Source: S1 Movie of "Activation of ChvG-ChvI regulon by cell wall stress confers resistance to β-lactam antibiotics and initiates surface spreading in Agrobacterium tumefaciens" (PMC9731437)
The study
The authors ask how this rod-shaped, pole-growing plant pathogen responds when cell wall synthesis is disturbed, either by depleting the essential wall synthase PBP1a (gene mrcA) or with antibiotics. They use microscopy on agarose pads, RNA-seq and mutants.

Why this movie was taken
It follows live cells as PBP1a runs out. In this strain mrcA is expressed only with the inducer IPTG. Cells were washed to remove IPTG and spotted immediately on an ATGN minimal-medium agarose pad without it. It is a single grey panel that appears to be DIC (the paper's method for the matching time-lapse), with no fluorescent marker. The caption gives one image every 10 min for 8 h, 48 frames; this file has 38 frames, so its exact time span is unsure, as is whether the same field is followed throughout. The identification rests on caption and file order; there is no label, clock or scale bar in the frames shown, and pixel size is not given.

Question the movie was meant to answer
How do the growth, shape and arrangement of the cells on the pad behave over time after the inducer is removed?

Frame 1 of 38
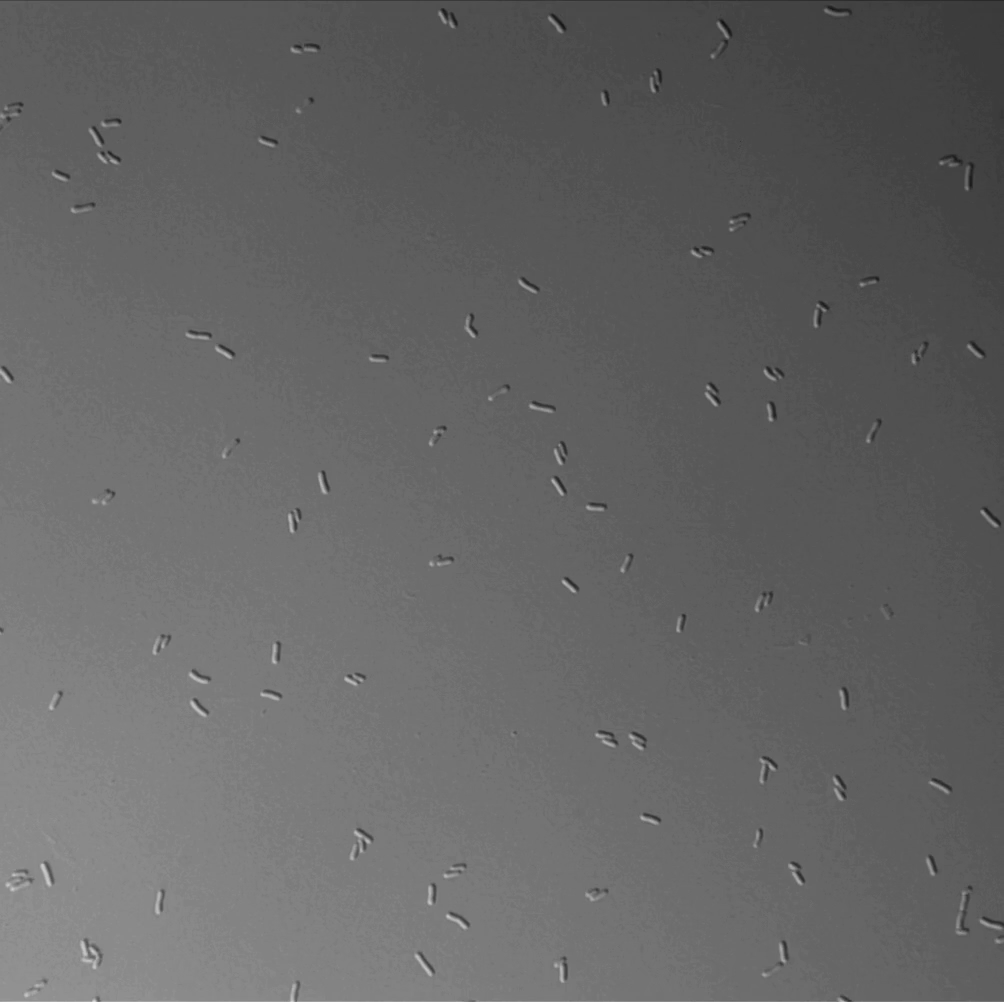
These are *Agrobacterium tumefaciens* cells, rods bounded by an inner membrane, a thin peptidoglycan wall and an outer membrane. Known work shows that this species inserts most new wall at one end, the new pole, instead of along the sides as *E. coli* does. Growth then shifts to midcell, where FtsZ-dependent septation splits the cell and creates two new poles. PBP1a is the main synthase for polar elongation (PMC8546619): it polymerises glycan strands and crosslinks their peptides. With IPTG gone, mrcA transcription should fall, but PBP1a already made should persist until it is diluted or degraded, so the movie asks what growth does as that pool shrinks.

At the start the population still looks rod-shaped and sparse. Most cells are short, straight or gently curved rods of fairly even width, without obvious swelling. Many sit singly; others lie in staggered side-by-side pairs or meet end to end at an angle, probably sisters from recent divisions, though some may simply have landed together. The pale bodies with dense ends need not be damaged: nearly all lie along one direction, the axis on which DIC gives a rod's flanks least contrast, so most are probably ordinary rods. Since the cells were spotted straight after washing, this is probably close to a PBP1a-replete baseline, although the frame cannot show protein level or viability.

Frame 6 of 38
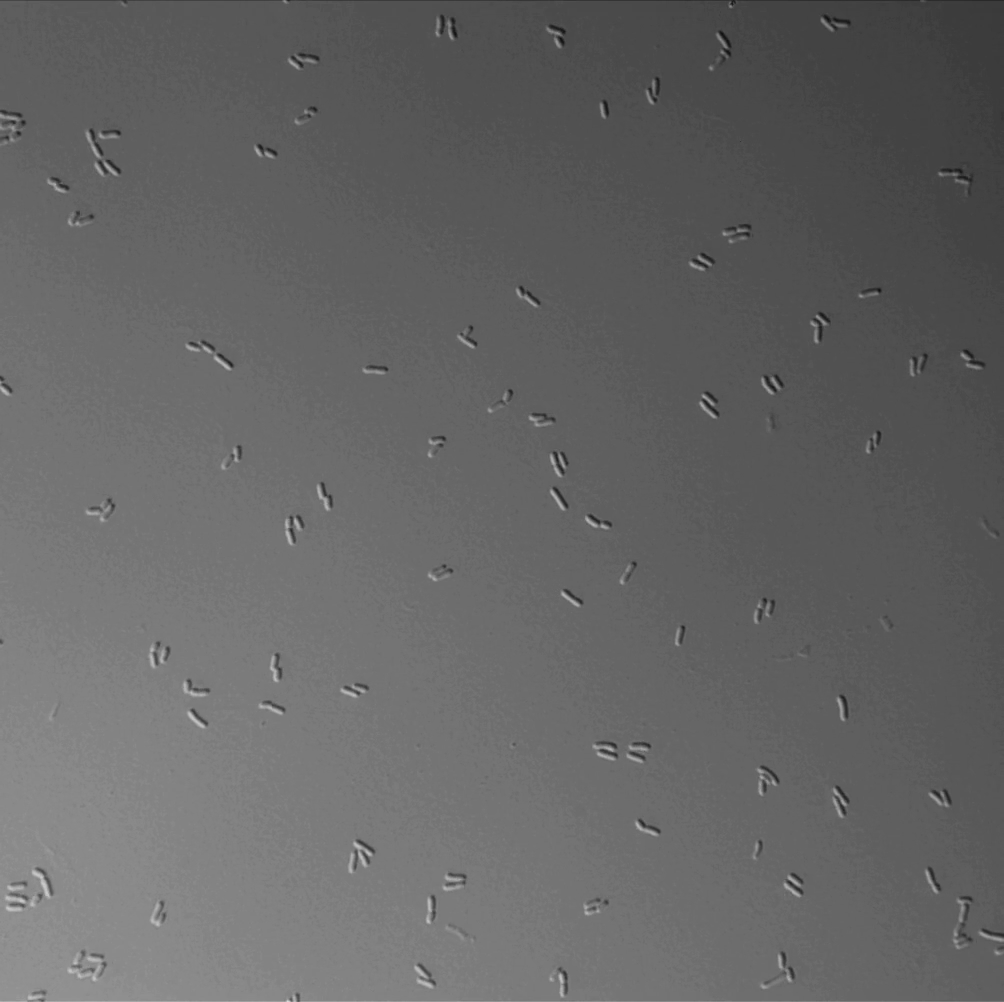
The cells are still growing and dividing, so existing PBP1a, or other synthases, evidently supports wall synthesis for now. Many rods that began single have split into two sisters, not all at once but cell by cell, as expected of an unsynchronised population. The sisters slip past each other into staggered pairs or fold into a V, probably because each elongates at the fresh pole made by septation and they push against one another. Other rods have only lengthened, at even width and without obvious swelling, so depletion has no clear shape effect yet.

A few rods lose their contrast between neighbouring frames and leave faint ghosts while cells around them stay sharp, which suggests lysis. This early, wash stress or pre-existing damage is as plausible as PBP1a loss.

The pale bodies are living cells too. In one, a constriction appears near the dense end, and that end becomes a sister that grows, swings out of line and gains full contrast as it turns, while the pale half stays intact. Others lengthen side by side. This is ordinary division in cells lying along the low-contrast axis of DIC.

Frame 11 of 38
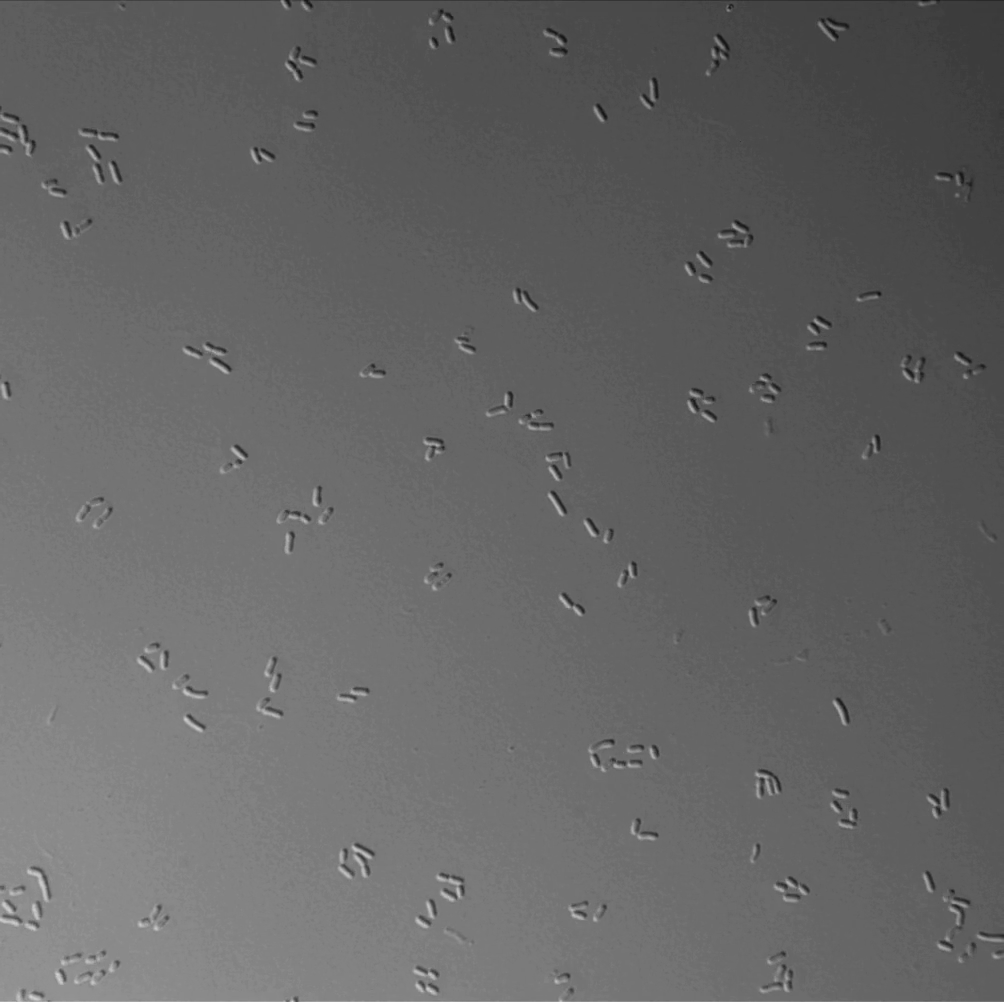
The population has gone through roughly another round of division, and the daughters now tend to move apart instead of staying packed. Many pairs have become groups of three or four short rods, so septation still works and the remaining wall synthesis supports it. Some long, undivided or bent rods persist, but cells still show no clear bulging.

The new feature is spacing. Sisters pivot around their junctions and then open gaps, leaving loose rings and scattered quartets with bare agarose between cells, where *Agrobacterium* microcolonies might otherwise pack side by side. The gaps open over a few frames and the cells stay near their birthplace, which argues against sustained swimming. Pushing by polar growth could start the pivoting but hardly explains continued separation without contact; weak adhesion or secreted polysaccharide that keeps cells apart are possibilities, though DIC shows neither, and there is no replete control here.

One isolated rod abruptly faded to a ghost, consistent with lysis, but such losses remain rare.

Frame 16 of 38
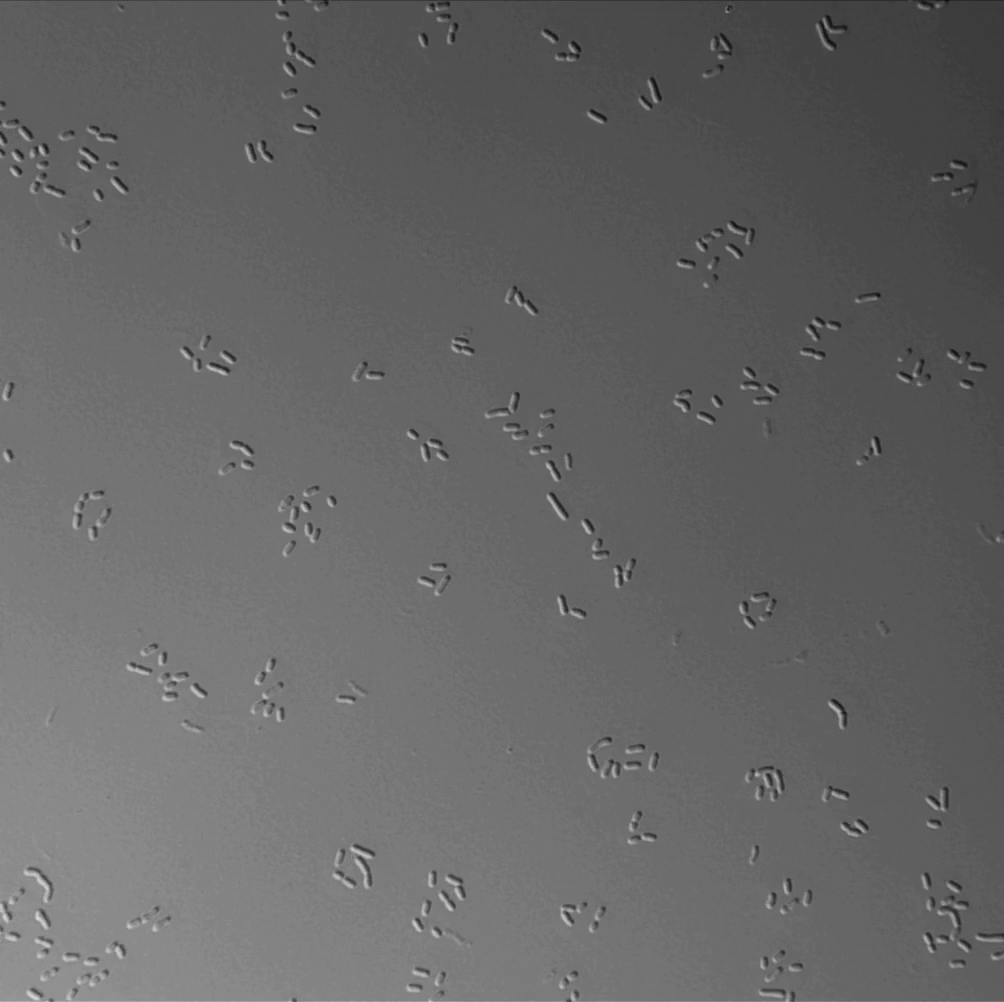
Division now seems to be outrunning elongation: many cells split while still short, so the clusters fill with stubby, nearly oval daughters. In one loose group of four to five rods, the bent member separates first, then its neighbours divide within a few frames, leaving about twice as many small bodies. This fits septal synthesis continuing while PBP1a-dependent polar growth weakens, as other work on this enzyme would predict, although newborn cells are always short and nutrient limitation could also reduce size. The response is uneven: some rods stay long, and a few are bent or kinked, perhaps where division is delayed or wall growth is asymmetric.

Daughters keep drifting apart, turning compact quartets into open rings and scattered patches, so poor cohesion persists through another round of division. Two rods, one beside an intact partner, abruptly fade to ghosts in the last two frames. That suggests lysis from a failing wall, but most cells remain intact and bulging is still not evident.

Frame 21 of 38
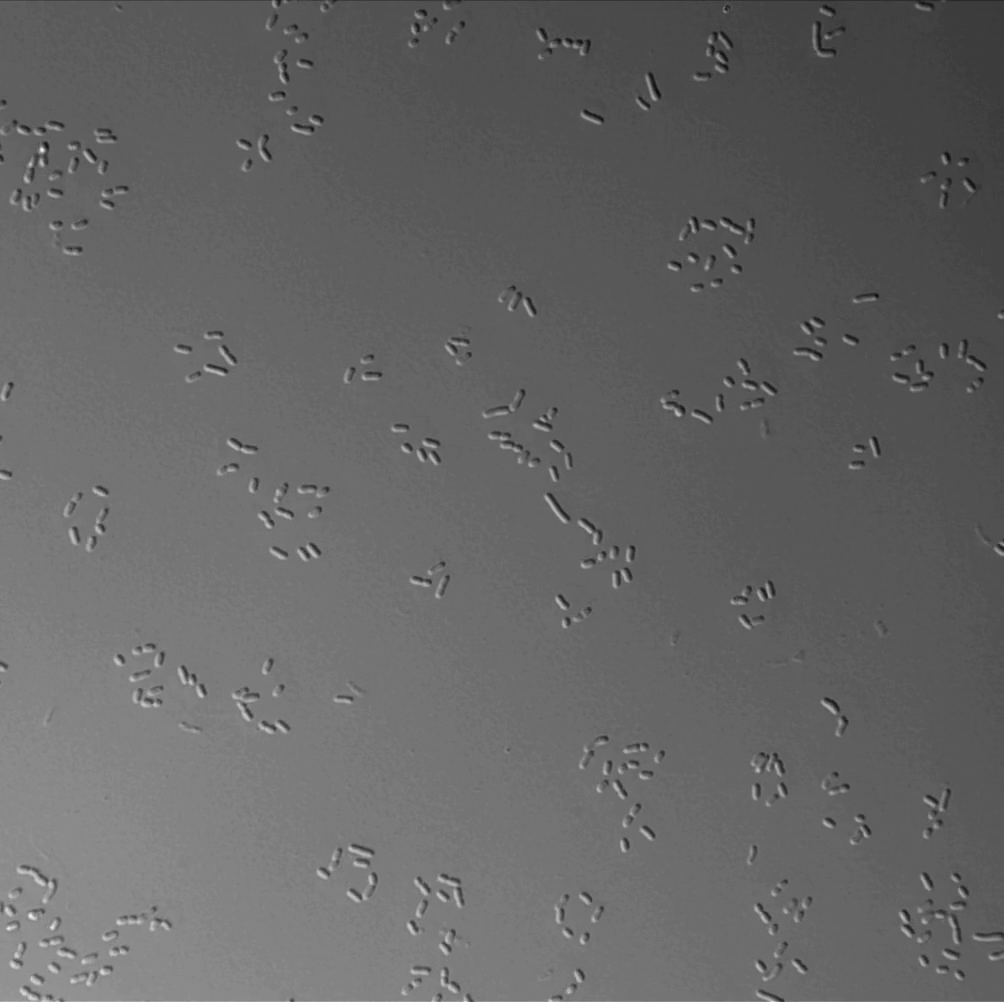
The population keeps growing and dividing without collapsing, and its lineages spread into increasingly open patches. A bent rod that had stayed undivided splits into two jointed sisters, and other rods split into short pairs. Some stubby daughters lengthen into constricted doublets, so elongation has not stopped. They still divide at a small size: the typical single cell stays about a fifth shorter than at the start while its width is unchanged. Because this persists as daughters regrow and divide again, a passing excess of newborns is unlikely to explain it fully; weaker polar growth and poorer nutrition both could.

Cells also move apart after losing contact. One short cell steadily leaves its siblings and approaches a neighbouring cluster, whose lower members pull away from the rest. A compact quartet opens into a hollow ring. Short, neighbour-related steps still argue against free swimming; failed cohesion or extruded polysaccharide remain guesses.

Growth is uneven: a few isolated or long rods barely change length and stay undivided, perhaps slow or arrested. Old ghosts persist, with no clear new wave of lysis and still no evident bulging.

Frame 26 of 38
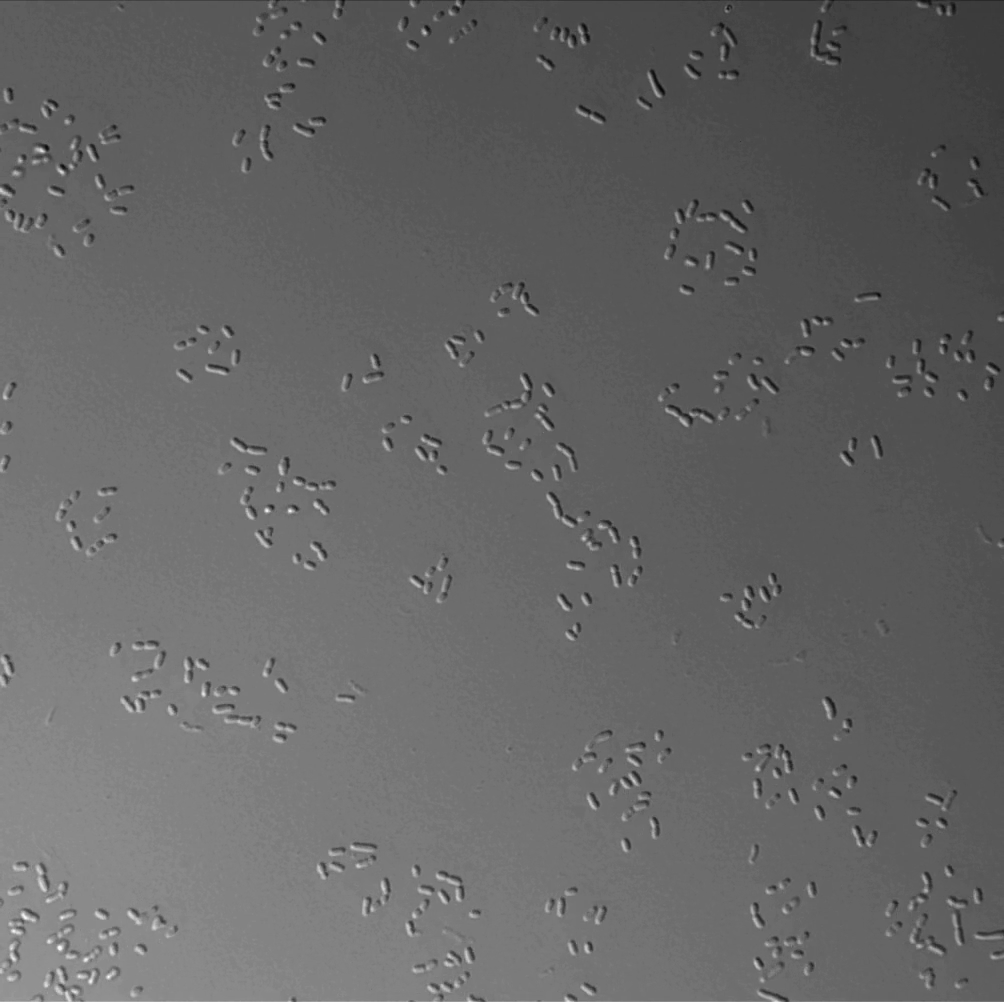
The lineages are still dividing, and their daughters keep spreading apart, so the remaining wall synthesis supports both elongation and septation. One isolated rod that had stayed single becomes an end-to-end doublet, so at least that cell was slow and not arrested, as I had allowed; another isolated long rod still barely changes. The long rod in the central chain bends into a jointed pair, consistent with septation followed by a pivot at the junction.

Spacing is the stronger response. In the central lineage, a tight row of short cells loosens over several frames into an open patch, and a nearby larger group now forms a hollow ring. These gradual, collective shifts again fit local spreading better than swimming. Cells may be secreting a hydrated polysaccharide such as succinoglycan that pushes them apart, but no matrix is visible.

Many daughters look short and oval, though cells tilted on the pad can also look compact. One rod in the patch right of the central chain now has a half about a third wider than a typical cell. That is a single case, perhaps wall inserted over too broad a zone; most cells keep their width, and there is no wave of lysis.

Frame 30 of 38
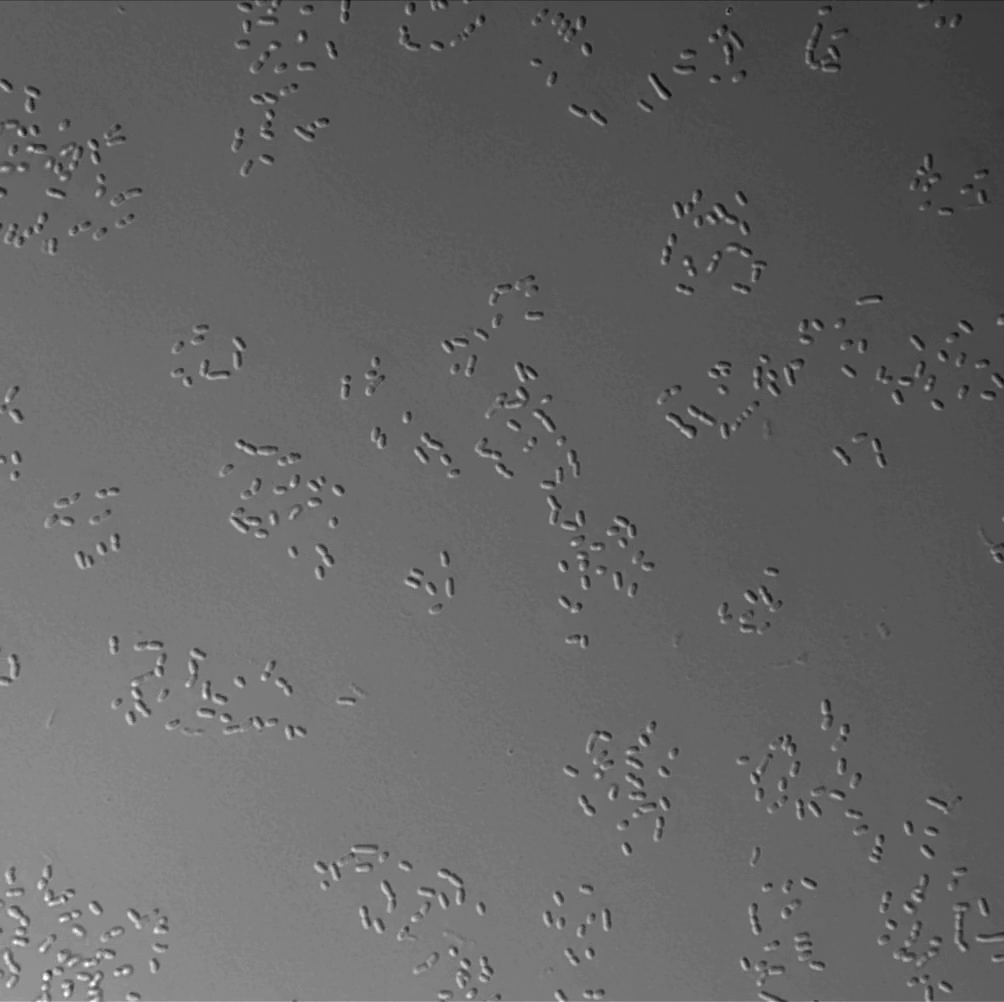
The lineages keep growing and dividing, so the wall machinery still completes septation after several generations on the pad. In the upper-left patches, a curved rod releases one daughter and its remaining part becomes a constricted doublet, while at the field edge a single rod becomes a V-shaped pair.

Daughters still do not pack together. A four-cell triangle opens into separate cells, and the cell inside a small ring moves outward until it touches a rod on the rim, leaving the centre emptier. That inside-to-rim movement is hard to explain by polar growth pushing alone; fluid or extruded polysaccharide accumulating between cells remains a guess. Neighbouring patches have spread enough to begin merging.

Two compact, bright bodies in one patch resolve into ordinary short cells, probably as they tip from standing on end to lying flat, so a few oval shapes are orientation. Orientation does not account for the general shortening, because cells lying flat are about a quarter shorter than at the start. One isolated rod remains nearly unchanged. The rod with one broad half keeps it, so that widening is lasting, but it remains exceptional and no new wave of lysis is evident.

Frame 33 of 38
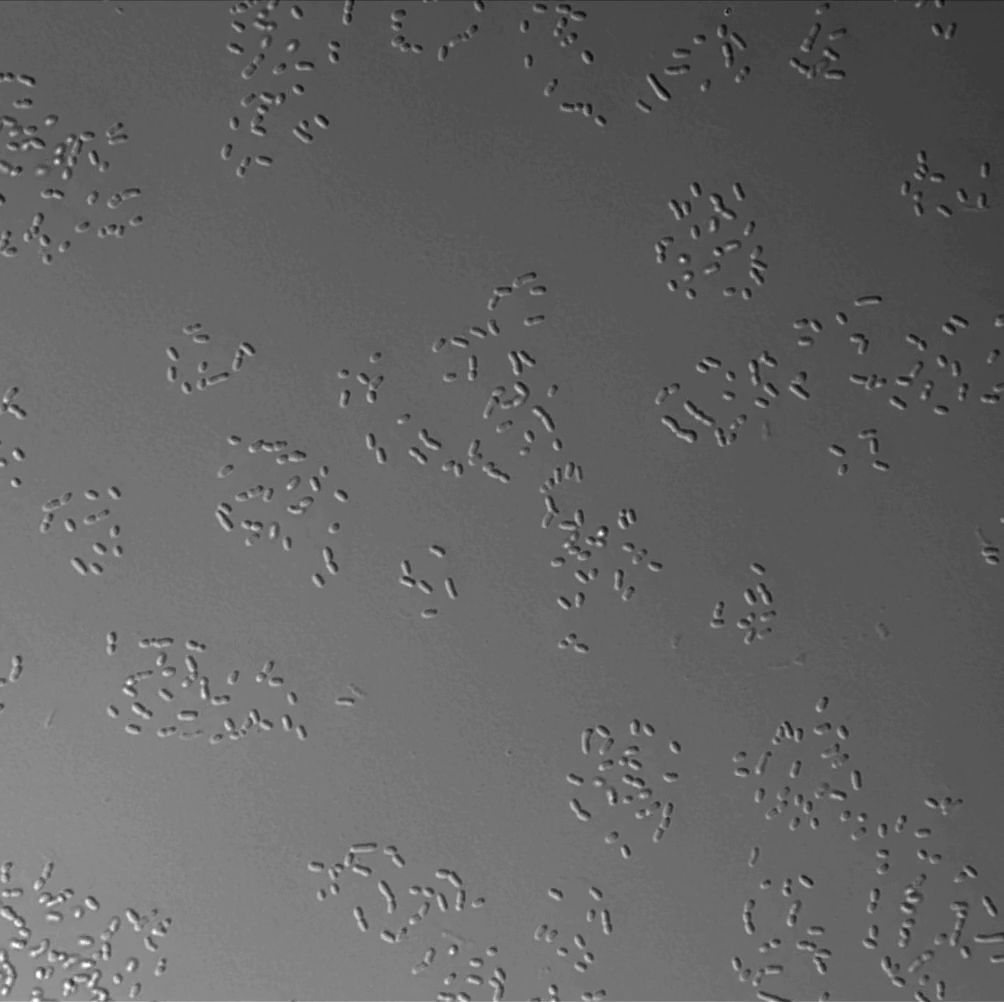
The lineages are still completing septation and separating their daughters, so wall synthesis has not failed in the population as a whole. The doublet in the small group right of centre breaks into two short cells, and the pair below the central chain becomes three.

Spreading does not only hollow the patches. In the upper-right ring, a curved chain breaks up and its cells occupy the gap, leaving an evenly spaced patch. The rings are therefore probably temporary arrangements, set by which cells divide and where daughters go, and not a fixed empty centre. This weakens my suggestion that material accumulates specifically in the middle, though a matrix around every cell remains possible. Neighbouring patches at centre and lower right now meet without packing tightly.

One body in the central cluster turns compact and very bright, probably a cell tipping upright or overlapping another. The long constricted rod keeps its broader, rounded end, so the widening is stable, but it is a single cell. The isolated rod is still unchanged, and no wave of lysis appears.

